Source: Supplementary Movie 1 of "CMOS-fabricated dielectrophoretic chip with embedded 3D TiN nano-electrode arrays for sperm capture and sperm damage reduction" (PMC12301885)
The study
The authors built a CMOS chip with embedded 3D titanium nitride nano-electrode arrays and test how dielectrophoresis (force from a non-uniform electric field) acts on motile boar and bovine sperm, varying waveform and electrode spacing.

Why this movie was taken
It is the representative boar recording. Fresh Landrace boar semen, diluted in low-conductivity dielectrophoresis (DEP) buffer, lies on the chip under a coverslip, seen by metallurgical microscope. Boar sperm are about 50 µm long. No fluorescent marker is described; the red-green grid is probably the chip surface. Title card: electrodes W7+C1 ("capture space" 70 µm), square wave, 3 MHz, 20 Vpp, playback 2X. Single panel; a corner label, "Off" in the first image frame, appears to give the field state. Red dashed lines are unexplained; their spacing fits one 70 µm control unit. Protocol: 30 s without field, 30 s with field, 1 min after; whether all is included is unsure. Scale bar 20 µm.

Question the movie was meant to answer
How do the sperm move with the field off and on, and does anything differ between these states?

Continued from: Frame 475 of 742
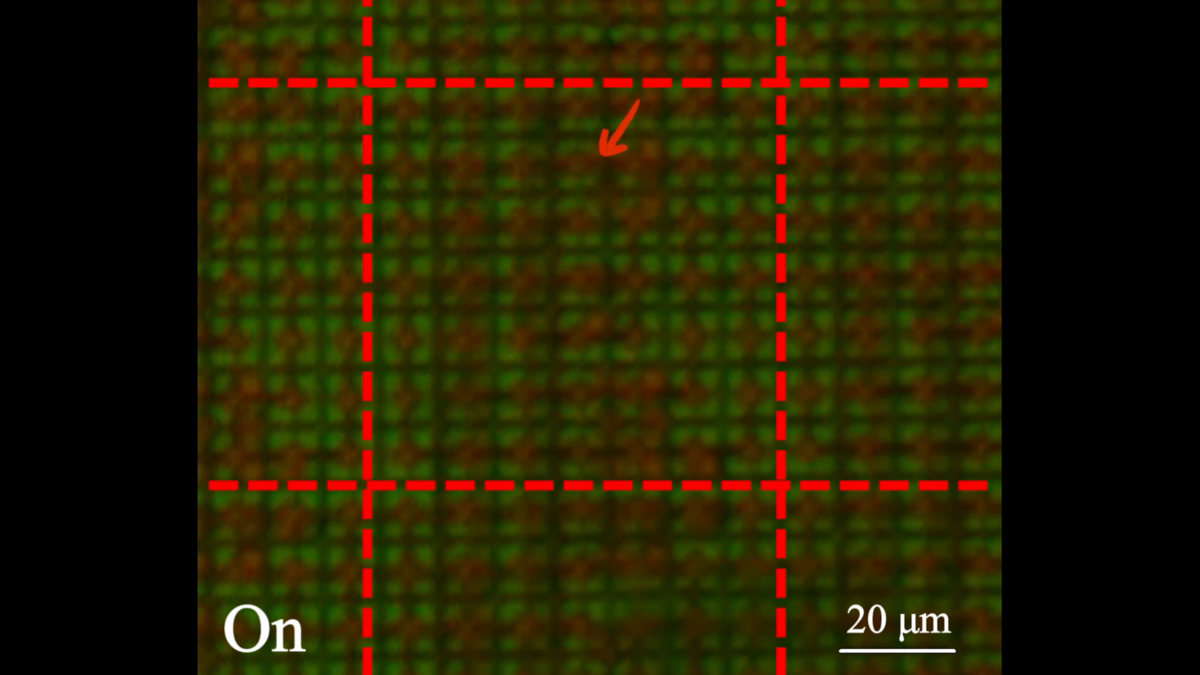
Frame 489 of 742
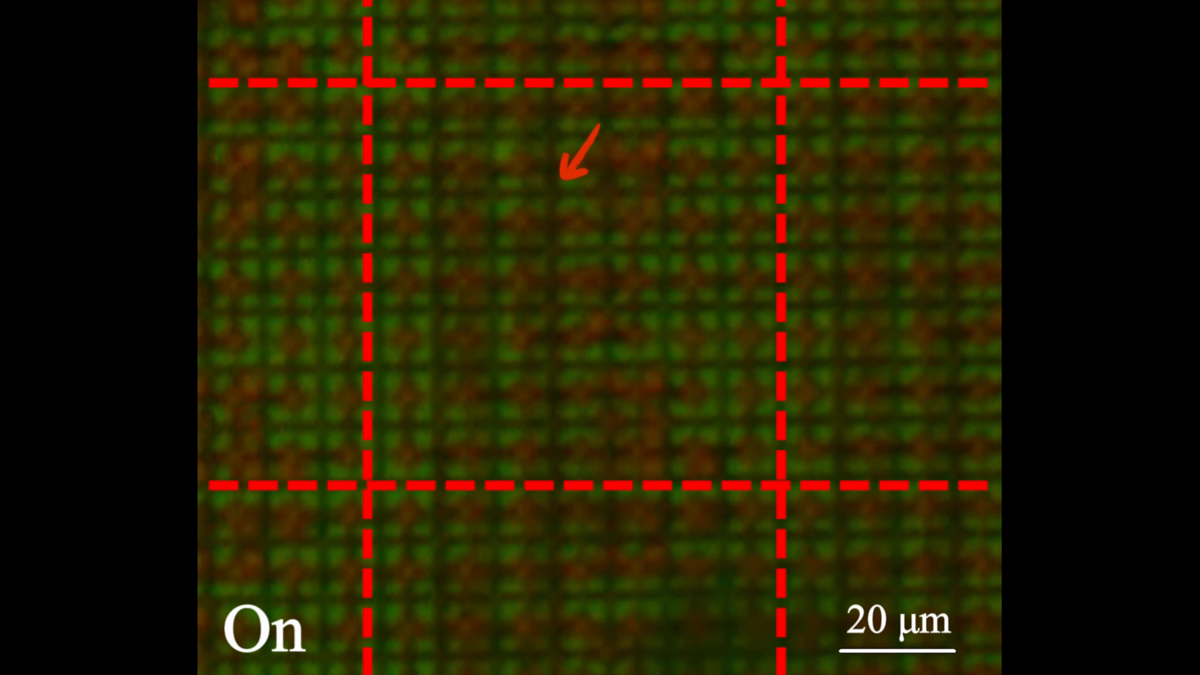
The marked sperm shifts about 8–9 µm farther from the right boundary with the field on. Its head appears as a bright glint, a dark patch and a bright glint again over these few views, moving with small zigzags, and the authors' arrow then steps after it, ending about 11 µm short. The cell is drifting or creeping from one lingering place to the next rather than staying fixed.

The alternation continues at much the same strength as during its faster run, so its head is probably still rocking or rolling; slow net movement need not mean a weak beat. A nearly balanced dielectrophoretic pull, a tight turn, or intermittent contact with the chip would each give vigorous head movement with little progress.

A diffuse dark area below the square strengthens again, and smaller dim patches persist in the lower left part of the square. Defocused cells or debris drifting in the film remain likely.

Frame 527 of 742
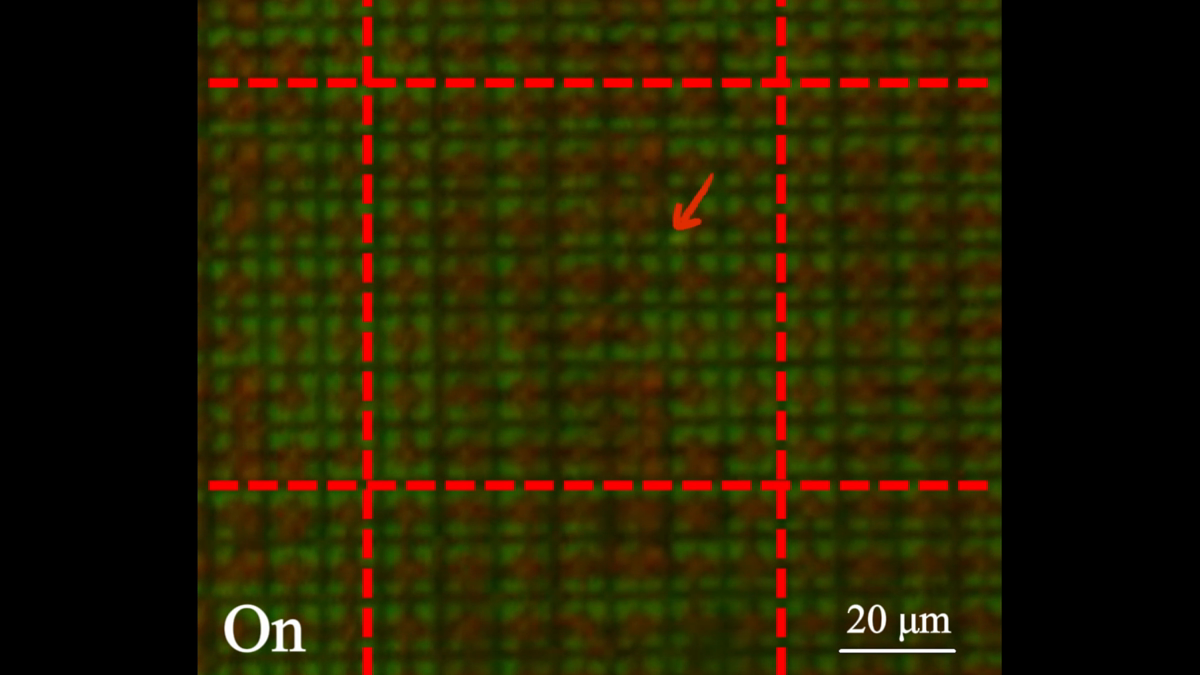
The marked sperm lingers with the field on, then heads back toward the right boundary. For most of the interval its head, alternately dark and bright, stays within about 12 µm of one place, first shifting away from the upper boundary. In the last several frames it moves some 10–15 µm toward the right, with a strong dark head just before the authors' arrow jumps ahead of it.

The cell has again gone from hovering to travelling while the field stays the same. A hold that fails would fit a dielectrophoretic pull that roughly matches flagellar thrust without pinning the head. Transient loose attachment does the same: in other work, a mouse sperm held at a surface for about 4 s detached with little change in beat frequency and swam off (PMC4354980). An asymmetric beat near a surface would also bring the cell back.

The dim patch elsewhere in the square changes slowly and doesn't blink, unlike the sperm.

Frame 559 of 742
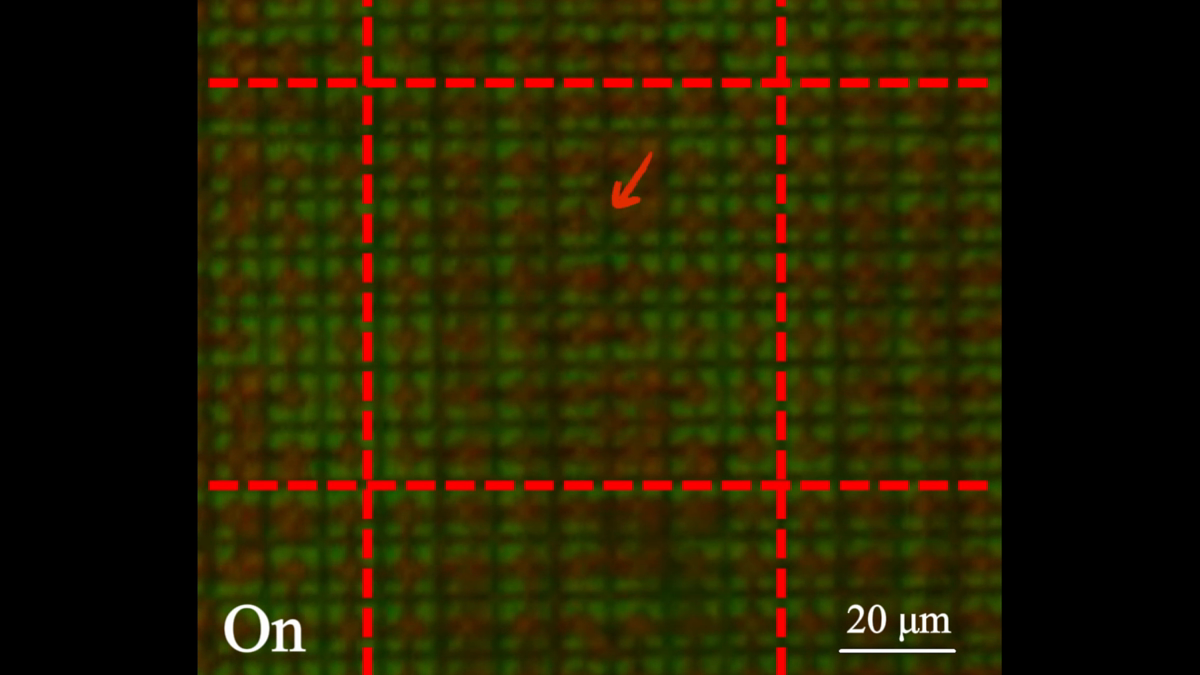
The marked sperm completes its move toward the right, hovers, and then turns back to a new place with the field on. Its head pauses for most of the interval within about 5–8 µm of one spot right of the square's midline, dark and clear in several views. It then travels about 10 µm back toward the upper left in a few frames, and by the end its dark and bright phases alternate at the same spot. The authors' arrow follows the turn.

The cell has thus reversed direction again inside the square. Thrust partly offset by a dielectrophoretic pull would fit, but tight circling or brief surface contact fits too. Stopping at the end could be the start of a firmer hold, which only time at that spot can show.

A broader dark area about 20 µm wide crosses the left boundary inward and drifts toward the upper boundary. It changes slowly and doesn't blink, so defocused cells or a clump carried by flow are likelier than one swimmer.

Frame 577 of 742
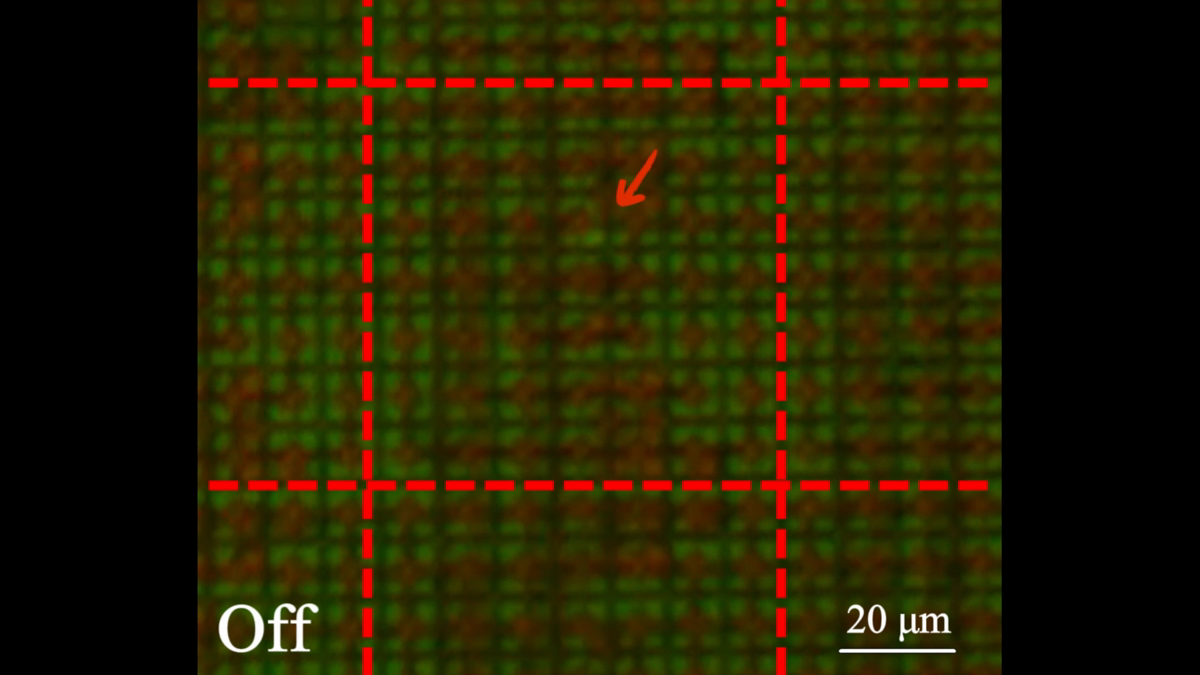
The marked sperm is now held at one spot while the field is still on. Its head reappears in nearly every view within a few micrometres of the same place, far less spread than in its earlier lingering, and it keeps switching between a dark body and a bright glint. A head that is fixed in place but still tilting or rolling is what this looks like, so the cell is probably alive and beating against something that holds it.

Dielectrophoretic force near an electrode could be that hold, and this is the closest the cell has come to capture. Adhesion of the head to the chip, perhaps after the field or its own swimming brought it into contact, would look the same.

The field goes off at the very end, which gives a direct test. Dielectrophoretic force should vanish almost at once, so a cell held only by the field should be able to swim away, whereas a stuck or tightly circling one should stay. The first field-off view shows a bright glint still at the spot, too early to decide.

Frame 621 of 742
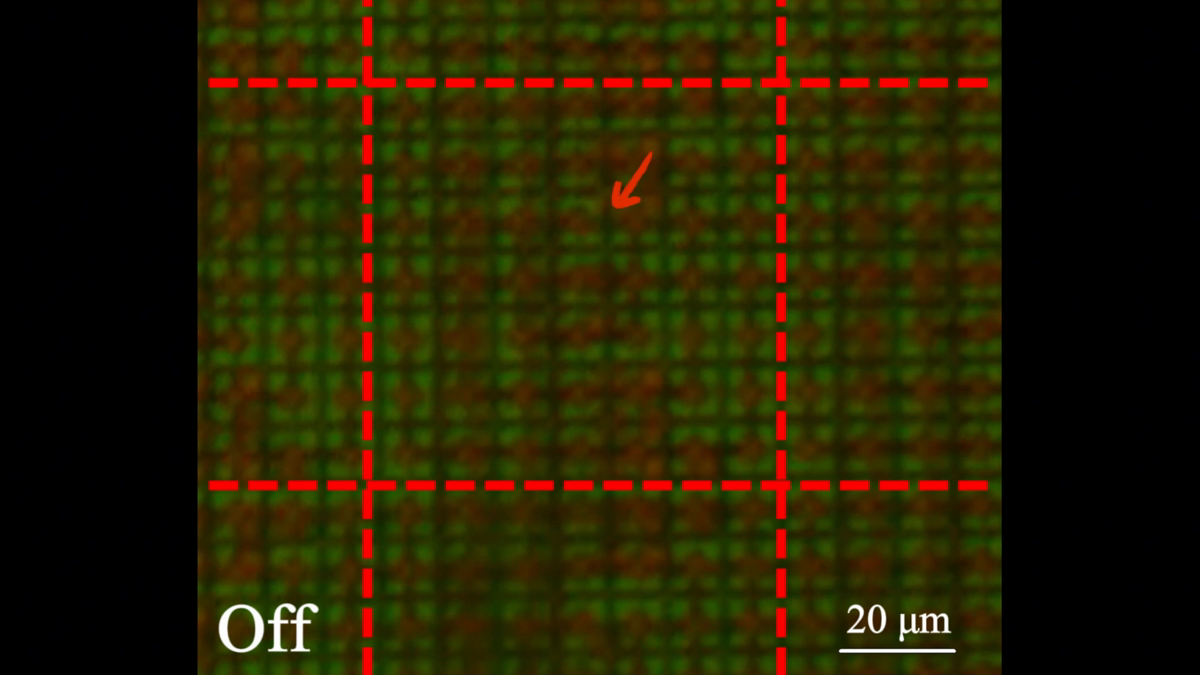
The marked sperm stays where it was when the field went off rather than swimming away on release. Its head is visible in most views throughout, within about 2 µm of the same centre on average, and it still alternates between dark and bright as it did before switch-off. So neither the hold nor the head's movement changes visibly when dielectrophoretic force ends.

The field therefore can't be what keeps the cell here now. A light attachment of the head or midpiece to the chip, with the flagellum still beating, explains both the fixed position and the blinking; very tight turning on the spot is a weaker alternative. Whether the field first pressed the cell onto the surface remains a guess. Loss of motility is less likely, because an immotile stuck head would be expected to keep one steady appearance.

Outside the left boundary, a diffuse dark patch moves inward by roughly 10–20 µm. It is broad and doesn't blink, so drifting, defocused material fits better than a swimmer near the chip.

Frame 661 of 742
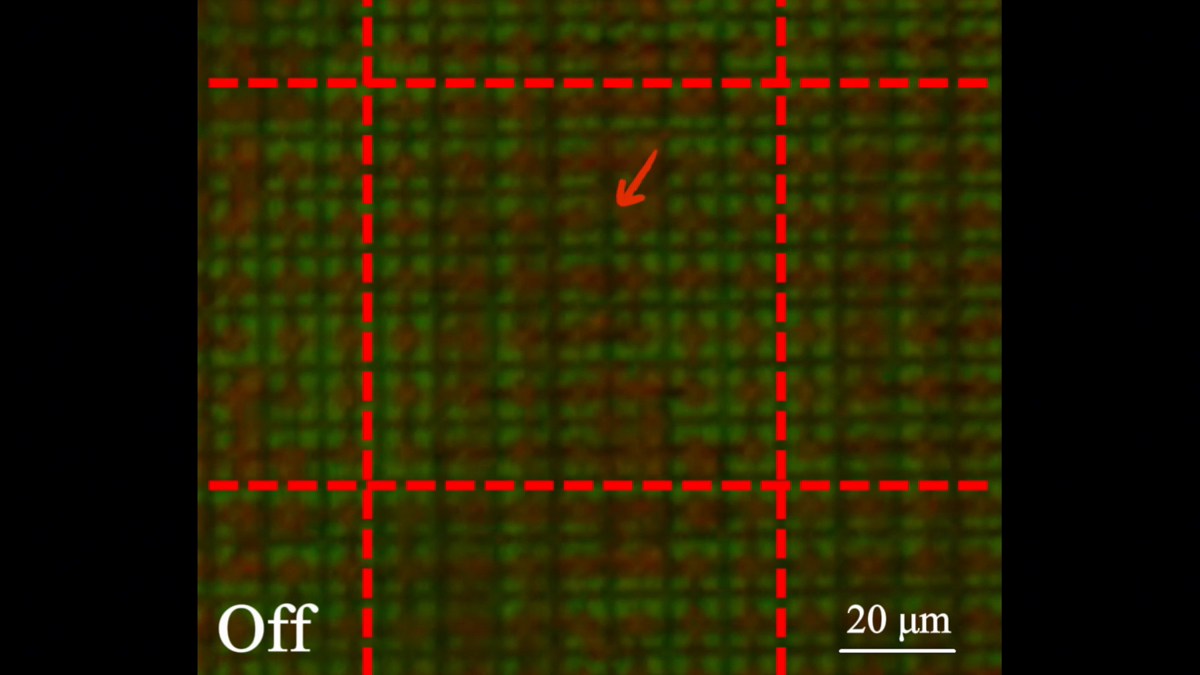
The marked sperm stays near its spot into the start of this interval with the field off, then fades from view. Its head is clear for the first few views, becomes weak and streaky, and is hardly above the background afterwards, without any visible run away from the spot. Rising out of focus or settling into an orientation with little contrast would explain this; it could also have left unseen. Its hold has in any case outlasted the dielectrophoretic force by at least 50 frames, which favours attachment to the chip over capture by the field alone.

Late on, another sperm enters the square across its left boundary and swims quickly toward the middle, covering some 30–40 µm in the last several frames and passing close to the marked cell's place. This is a moving cell with no field on, so it serves as a first free-swimming comparison. Its directed travel shows that motile sperm are still present after the exposure, so the buffer or the field hasn't stopped all of them.

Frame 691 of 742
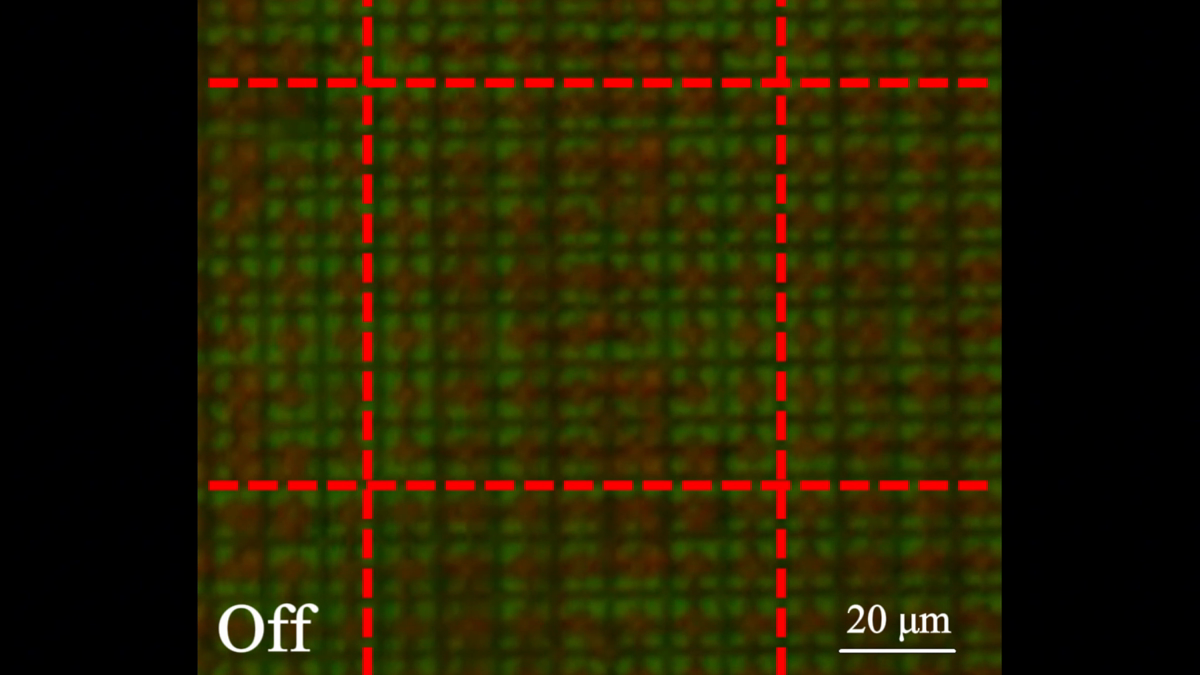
The second sperm crosses the rest of the square with the field off and leaves through its upper right corner. Its head shows strongly as a dark elongated body beyond the authors' arrow early on, and it is well outside the square about a dozen frames later, roughly 40 µm farther. Counting its entry, it has travelled close to 90 µm in 24 frames without stopping, so free swimming at this height carries a sperm right across the square.

That is faster than the marked sperm's crossing with the field on, but other cells moved comparably fast under the field, so one pair of cells can't show that the field slows sperm.

The marked sperm isn't visible at its spot, and the arrow is gone by the last view. It may be out of focus, turned to a low-contrast angle, or gone. Near the square's upper left corner, outside the boundary, a diffuse dark patch appears; it is broad and slow, so drifting defocused material is likely.

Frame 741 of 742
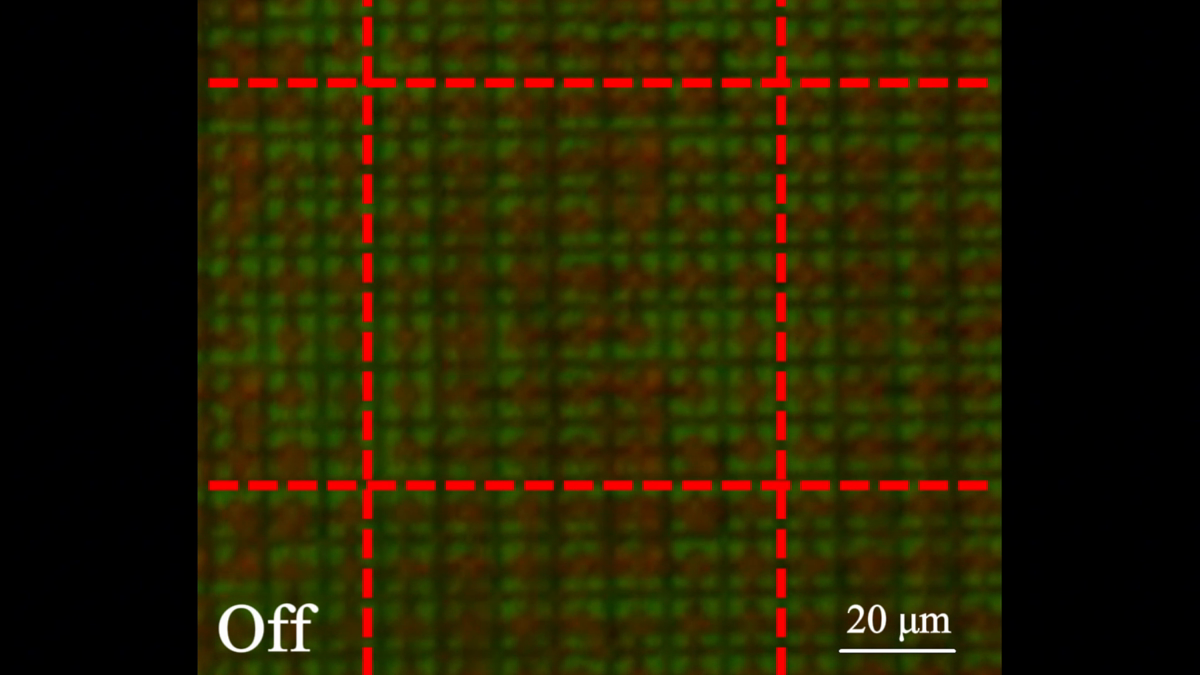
A sperm comes into view within about 8 µm of where the marked cell was held and swims away with the field off. Its head is strongly dark, then bright, then dark again as it runs toward the lower left, covering about 37 µm in 12 frames, and it is at or across the left boundary soon after. This is probably the marked cell detaching and leaving, given where it starts; a different sperm dropping into focus there can't be excluded, because the held cell had been lost from view.

If it is the same cell, it was a motile sperm only temporarily held. It ran well after the field ended, so the hold and its release don't follow the switch. Transient attachment to the chip, with the beat continuing, is the simplest reading.

A small dim patch stays just outside the left boundary to the end, shifting by only a few micrometres; it could be a stuck or defocused cell or debris. It wasn't carried there by any visible pull, so it isn't evidence of capture.

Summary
Boar sperm propel themselves by dynein-driven flagellar bending. In the megahertz field, intact sperm can polarise, and dielectrophoretic force could then compete with thrust, drag and surface contact. With the field off at first (to frame 127), head-sized bodies already flash up and fade as cells move through the focal plane. With the field on (127–577), one sperm swims in across the left boundary of the dashed square (about frame 203) and crosses to the right side by frame 247, its head alternating dark and bright. It hovers around the right boundary (251–391), runs about 25 µm back across the square (391–409), lingers again (411–523), and reverses once more (525–553). From about frame 553 it is held within about 2 µm of one spot, still blinking. The hold continues unchanged after the field goes off at frame 577, to about frame 629; then the head fades. At frames 697–709 a sperm, probably the same one, runs off from near that spot. Other sperm swim through with the field on (237–249, 331–353, 443–455) and off (653–677).

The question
Sperm swim in both states, and no consistent difference between them shows. If the field-on stretch is the protocol's 30 s, the marked sperm crossed at about 20 µm/s, other sperm moved at about 35–65 µm/s with the field on, and two runs with the field off were about 45–55 µm/s. These are few cells, at unknown heights. The marked cell does linger, reverse and finally stop under the field, as partial capture would predict. But its hold neither began at switch-on nor ended at switch-off, and other sperm crossed the square's boundary freely while it lingered. Loose attachment to the chip, or turning by its own beat, explains it at least as well. The early field-off stretch is too short and patchy for a matching baseline. The authors' arrow follows the cell in coarse steps, so the head gives the better track. No full tail is resolved; swimming is inferred from directed, blinking runs.

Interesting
1. The marked head stayed at one spot, dark and bright by turns, across switch-off (frames 553–629). It is probably a beating sperm attached to the chip, like the transiently attached mouse sperm described elsewhere (PMC4354980). Confidence is moderate for the hold, low for its cause. Repeated exposures on coated and uncoated chips, with sham exposures, would show whether the field promotes attachment.

2. The cell switched between hovering and running several times under an unchanged field (frames 251–553). Uneven field gradients, brief attachments or changes in beat could each do this. Confidence in the switching is fairly high, apart from frames 257–283, where other cells mix with it. Mapping the pauses of many cells against electrode positions, field on and off, would separate these.

3. Moving heads blink between dark and bright, with the field on or off. This could be a flat head rolling with the beat, though focus changes could add to it. Confidence is moderate. High-speed imaging on a transparent chip would show whether the blinking matches the beat.

